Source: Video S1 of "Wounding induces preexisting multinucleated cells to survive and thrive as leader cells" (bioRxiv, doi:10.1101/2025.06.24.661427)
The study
The authors grow sheets of MDCKII cells (a canine kidney epithelial line), in which a few cells have more than one nucleus, usually two. They follow these cells in intact sheets and in sheets scratched with a razor blade.

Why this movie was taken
It appears to be the unscratched condition, for comparison with wounded sheets; the file's caption says only "Video S1", so this comes from the text and the frames. The cells carry a p21 promoter-driven RFP reporter. Red is RFP, which reports p53 transcriptional activity in each cell; grey is brightfield, which the authors used to judge whether a cell has several nuclei. No separate nuclear marker is described for this experiment. Single panel; live imaging, one image every 15 min according to the methods. The printed clock (hh:mm) runs from 00:00 to 17:45. A white scale bar is at lower right; it is 20 µm in the matching figure, but its length is not stated for the movie.

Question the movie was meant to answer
What happens over about 18 h to RFP-positive cells, particularly multinucleated ones, in an intact epithelial sheet?

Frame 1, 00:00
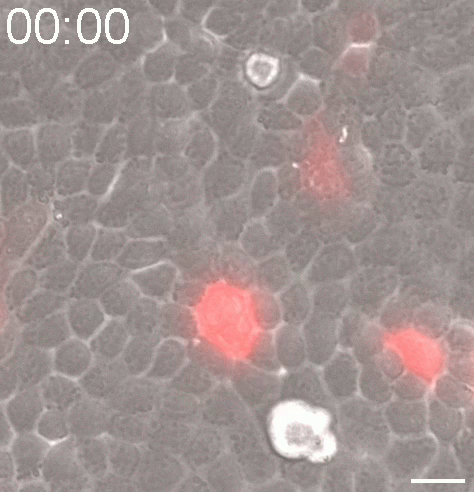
This is a confluent MDCKII epithelium, a monolayer whose cells adhere through junctions, share tension and limit one another's space. Such sheets normally keep their density steady by balancing division against extrusion of surplus or damaged cells. p53 adds stress surveillance: when active it switches on p21, which restrains the cell cycle. In other work, extra centrosomes after failed cytokinesis can activate p53, and MDCK cells with high p53 can be eliminated by neighbours through mechanical competition. The movie asks whether RFP-positive cells, especially multinucleated ones, persist in an unwounded sheet.

At the start the sheet is closed and tightly packed, and p53 activity differs sharply between cells. Most show no detectable RFP, whereas two cells express it strongly and a few others weakly, including a large, spread cell and a small adjacent pair. Because RFP accumulates and may outlast promoter activity, the signal reflects recent history as well as present activity. The brightest cell is broader than most neighbours and contains faint rounded outlines, probably two nuclei, though brightfield leaves this uncertain. It is still integrated among its neighbours. Two highly refractile, rounded bodies without evident RFP, one of them lobed, are probably extruded or dying cells, although the smaller could be in mitosis.

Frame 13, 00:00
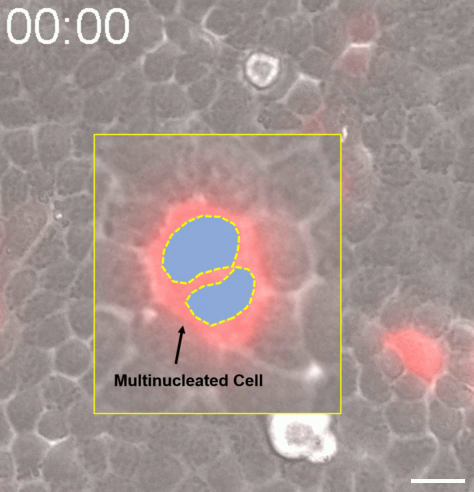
No biological time has passed: the sheet is still at 00:00, and the authors have enlarged the strongest RFP expresser and marked it as multinucleated. Their drawn outlines, which are not a nuclear stain, place two closely apposed nuclei inside one continuous RFP-filled cell with no evident junction between them. This supports the earlier tentative reading of two nuclei.

High p21-promoter activity therefore coincides with binucleation in this cell, although one cell cannot show that the second nucleus caused it. Such cells often arise when cytokinesis fails, or less commonly by fusion; neither origin is seen here. In other cell types, the extra centrosomes left by failed cytokinesis activate the PIDDosome, in which caspase-2 cleaves MDM2 and so stabilises p53. That route is plausible here but untested. The cell still lies flat and in contact with its neighbours, giving a starting point for judging whether it stays in the sheet.

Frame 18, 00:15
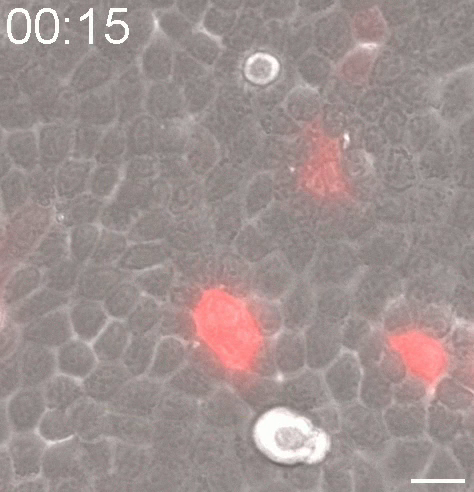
The epithelium stays closed over these 15 minutes, and the binucleate cell keeps its place in it: it remains flat, broad and angular against its neighbours, with no rounding or shrinkage that would suggest extrusion or entry into mitosis. The other RFP-positive cells also persist, including the large spread cell with intermediate signal. High p21-promoter activity therefore does not mean that a cell is about to leave.

Any small difference in RFP says little about p53 here, because transcription, translation and fluorophore maturation usually make such reporters respond over longer times. If neighbours are compressing the binucleate cell, the effect is not yet visible.

The lobed refractile body has shifted slightly relative to the sheet with no gap evident around it, which fits a dying or extruded cell lying loosely on top. The smaller one remains round and undivided, so mitosis is still possible.

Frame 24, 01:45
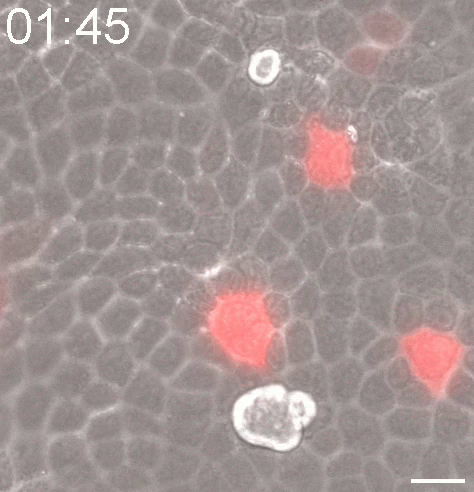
The epithelium keeps its RFP-positive cells over these 90 minutes while their borders are remodelled. The binucleate cell goes from a long oval to a more angular shape with concave edges and pointed corners. Corners like these suggest that junctional tension and neighbour pressure are reshaping it. It stays flat and strongly RFP-positive, without a clear loss of area or any rounding, so this is not yet extrusion.

The intermediate RFP cell draws in its trailing lower edge and brightens in every interval, reaching about 1.8 times its 00:15 RFP level by 01:45. Its footprint changes little and the weak RFP pair hardly brightens, so thickening or focus alone is unlikely. Ongoing p21-promoter activity and maturation of RFP already made could both contribute. Two elongated, side-by-side outlines inside it from about 00:45 may be two nuclei, but brightfield leaves this uncertain.

The lobed body keeps changing outline, its granular interior widening, which probably reflects blebbing and swelling of a dying cell. The smaller one keeps its size and has not divided after at least 1 h 45 min rounded. Ordinary mitosis is therefore less likely than a dead or extruded cell.

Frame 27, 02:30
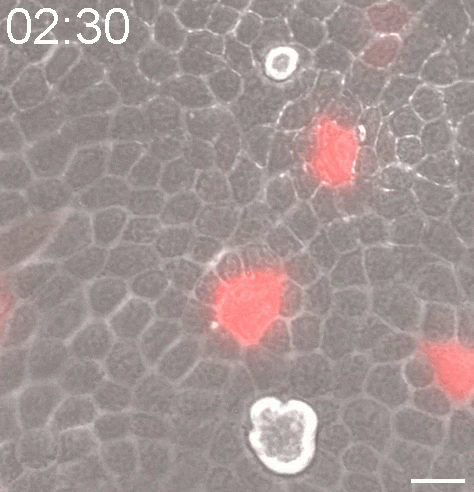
The sheet keeps all three strongly RFP-positive cells while the epithelium around them flows and rearranges. The binucleate cell, the one nearest the lobed body, draws in its pointed lower end and spreads along the opposite edge. Its area barely changes, and small neighbours remain tucked against its narrowing side. Exchange of contact length with these neighbours, probably driven by junctional actomyosin, explains this better than loss of volume. The RFP-positive cell farthest to the side moves away from it, so the sheet is shearing locally rather than sliding as one block.

The cell that had been brightening now levels off, but all three strong cells are close to the display's maximum, so a further rise in p53 output could be hidden. The crisper junctions at 02:30 reflect focus, not stronger adhesion.

The lobed body turns, and its side lobe becomes a shallow cleft, without dividing. This fits a blebbing cell loosely held on the sheet. The smaller body stays round, keeps its size and remains undivided at 2.5 h, further weakening mitosis as an explanation.

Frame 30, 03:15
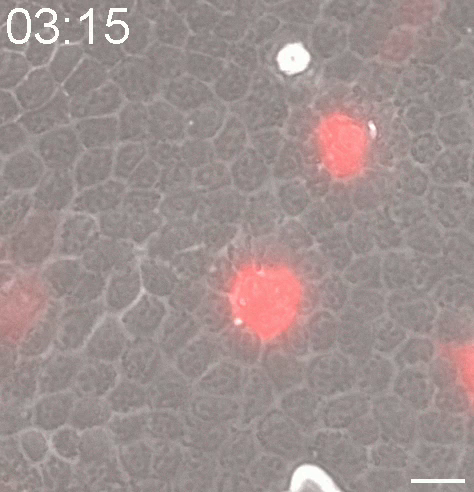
The monolayer keeps flowing as a closed sheet while its strongly RFP-positive cells stay embedded. The cells do not all travel equally: the weak RFP pair moves farther than the strongly positive cell near it, so neighbours are still shearing past one another. A moderately RFP-positive cell comes into view at one edge as another strong one leaves at the opposite edge. That is displacement, not p53 switching on or off.

The two strong RFP expressers still in full view lose corners and become smoother, the larger one mainly in the last 15 minutes, with little change in footprint. Shifting junctional tension or some thickening under neighbour pressure could do this, but softer focus also blurs corners. Neither shows clear extrusion.

The lobed body moves largely independently of the sheet, fastest in the first 15 minutes, which strengthens the view that it is detached. The smaller body loses its dark centre, briefly shows a small protrusion and remains undivided after 3 h 15 min, consistent with a dying cell.

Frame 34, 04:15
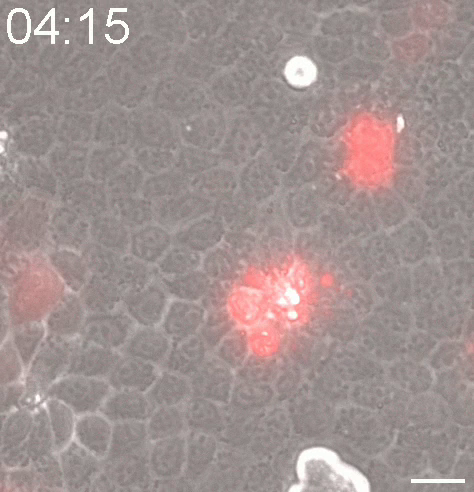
The epithelium is now eliminating the marked binucleate cell, which can be followed in every image from 00:00, most likely by apoptotic extrusion. It pulls into a peak at 03:30. By 03:45 borders converge over its centre like a rosette, suggesting that neighbours are closing in, though a focus jump makes them easier to see. It crumples by 04:00, and by 04:15 it is RFP-filled lobes, refractile fragments and a separate droplet. RFP retained in these pieces suggests largely intact membranes, favouring apoptosis over lysis.

No hole opens, so the barrier probably stays sealed. In other epithelia, neighbours' actomyosin contracts around a dying cell while caspase-activated ROCK1 drives blebbing. Whether compression or p53 triggered death here is unresolved.

Two cells without evident RFP also begin to break up toward the side: one at the edge of view becomes granular by 03:45–04:00, and another shows its first refractile granules at 04:15. Removal here therefore probably does not require detectable p21-promoter activity. The other strong expresser stays flat, angular and embedded, so high activity alone does not set when a cell leaves.

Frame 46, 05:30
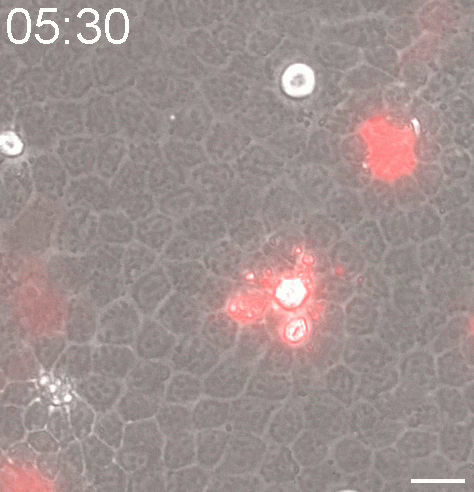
The epithelium is completing the elimination of the marked binucleate cell, which the authors now label "Cell Elimination". Its remains mostly resolve by 05:00 into a rounded, highly refractile central body, RFP-filled lobes and small vesicles, and change little afterwards. Such packaging fits apoptotic fragmentation, with condensed contents and membranes still holding RFP. Neighbours stay continuous around the remains with no open gap, so the sheet has probably sealed beneath them, although the debris hides the closure.

The two cells without evident RFP toward the side continue to die. One becomes a cluster of refractile granules on which neighbouring borders converge; the other, at the edge of view, gathers into a round refractile body by 04:45. Both are probably eliminations, so strong p21-promoter activity is apparently not required for removal here.

The other strong expresser stays flat and regains concave edges and pointed corners, suggesting junctional pulling within an intact sheet. The intermediate RFP cell at the edge of view dims and looks softer, but defocus or flattening could explain this without falling p53 activity. Another RFP-positive cell comes into view at a corner of the field, again by displacement rather than new expression.

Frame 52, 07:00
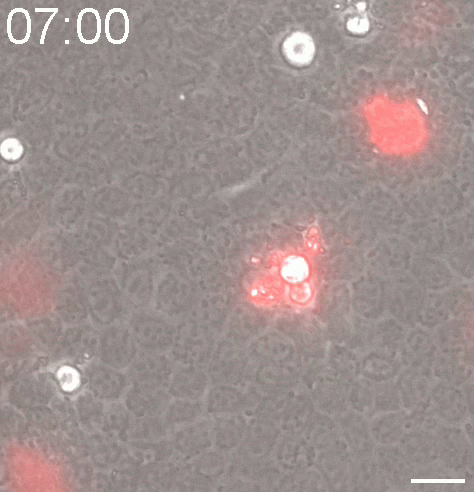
The epithelium is compacting the dead cells it has removed. The granular RFP-negative cell stays a cluster until 06:45, then by 07:00 resolves into one rounded refractile body with little debris, strengthening the earlier view that this was an elimination. The collapse is quick, probably as cortical contraction or rounding gathers the fragments, though some could have floated away or been engulfed by neighbours.

The eliminated binucleate cell's lobes draw in around its refractile core, and the lower vesicle stops being strongly refractile around 06:15–06:30. These remains still hold RFP and travel with the sheet, so they are probably still attached to it.

Another lobed, RFP-negative body appears suddenly near the upper edge at 06:15, where intact cells were visible at 06:00, and partly rounds up by 07:00. It may be a further dying cell, but it could be drifting debris.

The other strong expresser develops a notch on one edge by 05:45–06:15 that fills by 07:00, with little change in area. Junctions seen meeting its border at 06:15 show it is still embedded, so nearby deaths have not triggered its loss.

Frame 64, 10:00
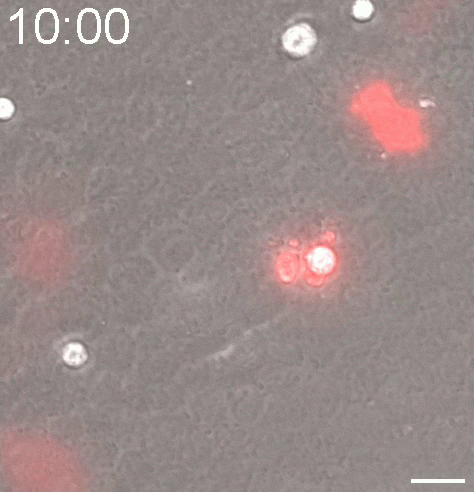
The epithelium has moved from removing the dead cell to carrying its remains, which slowly tidy themselves into a tight cluster. The granular lobe becomes a smooth oval by about 08:00, the outlying fragment is drawn toward the refractile core and the lower vesicle tucks beneath it. The pieces still hold RFP almost six hours after the collapse, so at least some membranes remain sealed, as expected of apoptotic bodies before secondary lysis. No neighbour visibly engulfs them, and they stay together, probably through adhesion to each other and to the sheet.

The other strong expresser remains flat and embedded. It lengthens by 08:00, broadens again by 09:00, then gains an indented waist by 09:30 that persists at 10:00. Without prior rounding, this looks less like cytokinesis than neighbours pushing in or uneven junctional tension.

The lobed body near the upper edge loses its fragments and is round by 07:30, which fits a dying cell without proving that it died here. The RFP-positive cell at the corner becomes broader and dimmer. Spreading, or softer focus, would dilute its signal without any fall in p53 output. Junctions fade with focus, so their disappearance does not indicate weakened adhesion.

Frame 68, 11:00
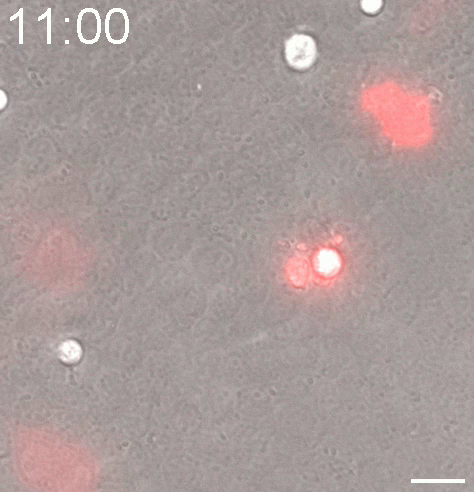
The epithelium still holds the surviving strong RFP expresser, whose waist now proves reversible. The indentation fills from 10:15, leaving a broad, angular cell by 10:30. At 11:00 a shallower notch returns on the edge facing the remains. No furrow deepens and no daughters separate, so this weakens cytokinesis further and favours fluctuating junctional tension or neighbours shifting against a flat cell. RFP stays strong without collapse or rounding, so seven hours after the other strong expresser died, high p21-promoter activity still has not led to this cell's removal.

The eliminated cell's remains barely change: core, oval lobe and outlying fragments stay clustered and hold RFP, so some membranes are probably still sealed. They shift the same way as the RFP-positive cells, whereas the small RFP-negative body between the two weaker RFP cells drifts slightly the other way, suggesting it is more loosely attached. The intermediate cell looks more diffuse, but softer focus prevents reading this as falling p53 activity.

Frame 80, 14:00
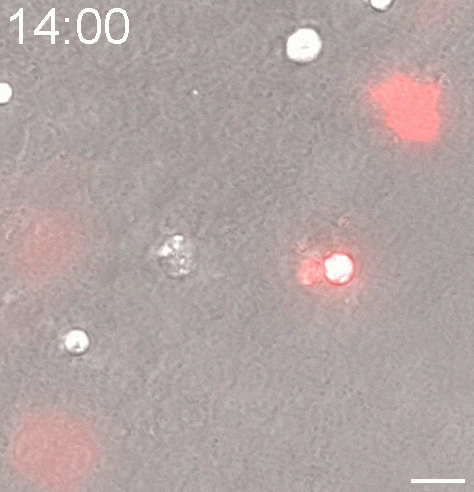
The epithelium retains a weaker RFP-positive cell, the broad one at the corner of the field, that is probably binucleate. From about 11:30 brightfield shows two rounded, nucleus-like outlines side by side inside its continuous RFP-filled body, and they recur in many later images. Its total RFP does not fall as its footprint widens. If both outlines are nuclei, having two nuclei and an active p21 promoter has not been enough to remove this cell in the roughly ten hours it has been in view.

The surviving strong expresser stays embedded, repeatedly pushing out and flattening corners with little net change in area, as expected if junctional pulling fluctuates around a cell that is still attached.

A granular refractile cluster without RFP arrives at 13:45 beside the intermediate RFP cell and by 14:00 lies well away from there, toward the eliminated cell's remains, while the cells beneath barely move. It is therefore loose debris, perhaps a dead cell shed elsewhere, rather than a death at this spot.

The older remains are deteriorating: the outlying fragments gradually lose RFP, and the oval lobe shrinks and becomes irregular by 14:00. Leakage as apoptotic membranes fail could explain this, as could degradation or defocus. The refractile core persists, so no complete clearance by neighbours is evident.

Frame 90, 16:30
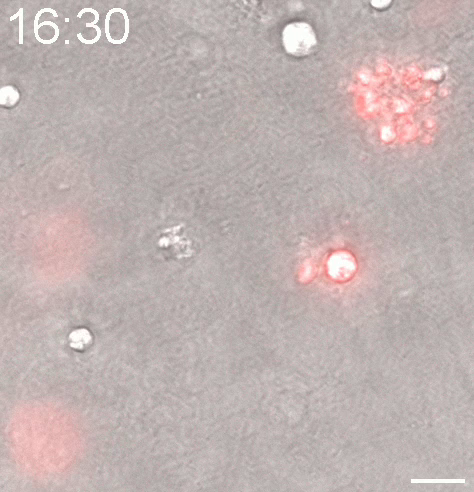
The epithelium now eliminates its other strong RFP expresser, again probably by apoptotic extrusion. The cell is flat, angular and embedded at 14:30, but by 14:45 it has collapsed into RFP-filled lobes, with fine lines radiating into the surrounding sheet. These are probably neighbours stretched toward the dying cell as they close beneath it, and they have faded by 15:15 with no gap visible.

The lobes then divide more slowly into many small refractile bodies, most still holding RFP, so their membranes are probably sealed. Unlike the first cell's remains, they have not gathered around one core and cover about a fifth more than the original footprint, suggesting that they lie loosely on the sheet.

The earlier view that this cell tolerated high p21-promoter activity needs revising: it survived about eleven hours longer, but was also lost. Both weaker RFP cells persist, including the one with two nucleus-like outlines, which fits a link between strong activity and elimination without proving cause. The collapsing cell's own nuclei cannot be read here; the paired outlines seen in it early on only hint that it was binucleate.

The granular RFP-negative cluster that drifted in has stopped moving, so it has probably stuck to the sheet.

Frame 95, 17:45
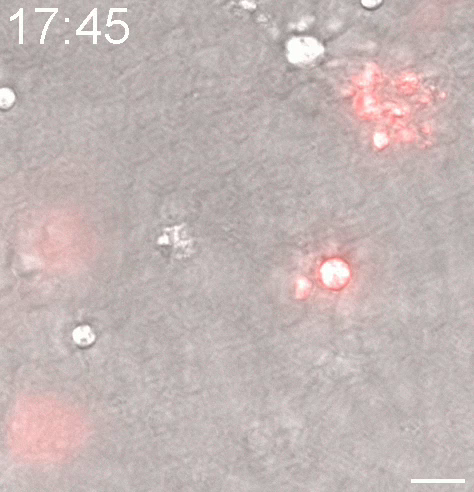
The epithelium loses no further RFP-positive cell in view, and the second eliminated cell's remains are starting to deteriorate. Its rounded lobes become irregular from about 17:15, and RFP thins between them and along the side facing away from the first cell's remains. Apoptotic membranes failing and leaking, or slow dispersal, would explain this, though focus shifts at 17:45. The fragments still gather around no core, whereas the first cell's refractile core stays round and RFP-positive more than 13 hours after its collapse, so neighbours have visibly cleared neither.

The RFP-negative granular cluster holds its place, so having drifted in it now adheres to the sheet. A small refractile body near the first remains at 17:15 is gone by 17:30, when a similar one lies far off, so it is floating debris. More loose material gathers around the old round body near the second remains.

Both weaker RFP cells persist with no open gap visible in the sheet, including the one that is probably binucleate. Over nearly 18 hours, the two strong expressers that stayed in view, one of them the marked binucleate cell, were eliminated without a wound. The contrast suggests that strong p53 output matters beyond nuclear number, but so few cells cannot separate the two.

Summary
This MDCKII epithelium discards cells while neighbours keep it closed, and p53 activity, reported by p21-driven RFP, differs between cells. At 00:00 the marked binucleate, strong expresser is flat and embedded. As the sheet flows, cell borders remodel, probably through junctional tension. By 03:45 borders converge over this cell; by 04:15 it is RFP-filled lobes, a pattern best explained by apoptotic extrusion. The second cell to be lost, traceable by a refractile speck at its edge, is the spread cell that began dimmer and roughly doubled its RFP by 01:45. It stays embedded for hours, collapses between 14:30 and 14:45, and fragments further. A third strong cell leaves view by about 04:15, fate unknown. Weaker RFP cells persist, one of them probably binucleate. Two RFP-negative cells probably start to die between 03:45 and 04:15; a granular cluster at 13:45–14:00 is debris that drifted in. No gap opens, although focus hides most junctions late on. Remains keep RFP for hours, so some membranes probably stay sealed, and neighbours do not visibly clear them.

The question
The movie answers this partly. In an unwounded sheet, strongly RFP-positive cells can be eliminated: 00:00 and 03:15 show the marked cell intact, 03:45–05:30 its loss, and 14:30–16:30 the loss of the second. The first was binucleate by the authors' outlines and can be followed without a break; paired outlines at 00:45–02:00 only hint that the second was too. Neither RFP nor two nuclei guarantees loss within the time watched: weaker cells remain at 17:45, and one shows two nucleus-like outlines from 11:30 to about 14:15. Probable RFP-negative deaths show that detectable reporter activity is not required. In the paper's Video S2, the followed RFP-positive cells near an untreated scratch stay whole for about 5.5–6 h, whereas with LY-294002 they fragment much as here, which fits protection by the wound, though nuclear number was not checked there. With so few cells, this movie cannot separate binucleation from p53 activity, or competition from cell-autonomous apoptosis.

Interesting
First, the second eliminated cell brightens steadily from 00:00 to 01:45 while its footprint changes little and the weak RFP pair hardly changes, so thickening or focus alone is unlikely. A real rise in p53 output about 13 h before death is likely, though reporter maturation could contribute and display saturation hides what follows. In polarity-deficient MDCK cells, compaction raises p53 further (PMC4848481), but no marked compaction is seen here. Unsaturated imaging with a constitutive reference fluorophore, plus p53 knockout, would test whether rising output predicts loss.

Second, a broad, weaker RFP cell with two nucleus-like outlines survives for the more than 13 h it is in view. Low p53 output might permit binucleate cells to survive, but this is one cell without a nuclear stain. Segmenting many cells with membrane and nuclear markers would separate the effects of size, ploidy and RFP on survival.

Third, the first cell's remains round up around one core, whereas the second's stay scattered. This could reflect different contractility or adhesion during death; confidence is low with one example each. Caspase and membrane-integrity reporters, with ROCK inhibition begun after caspase activation, could distinguish these.

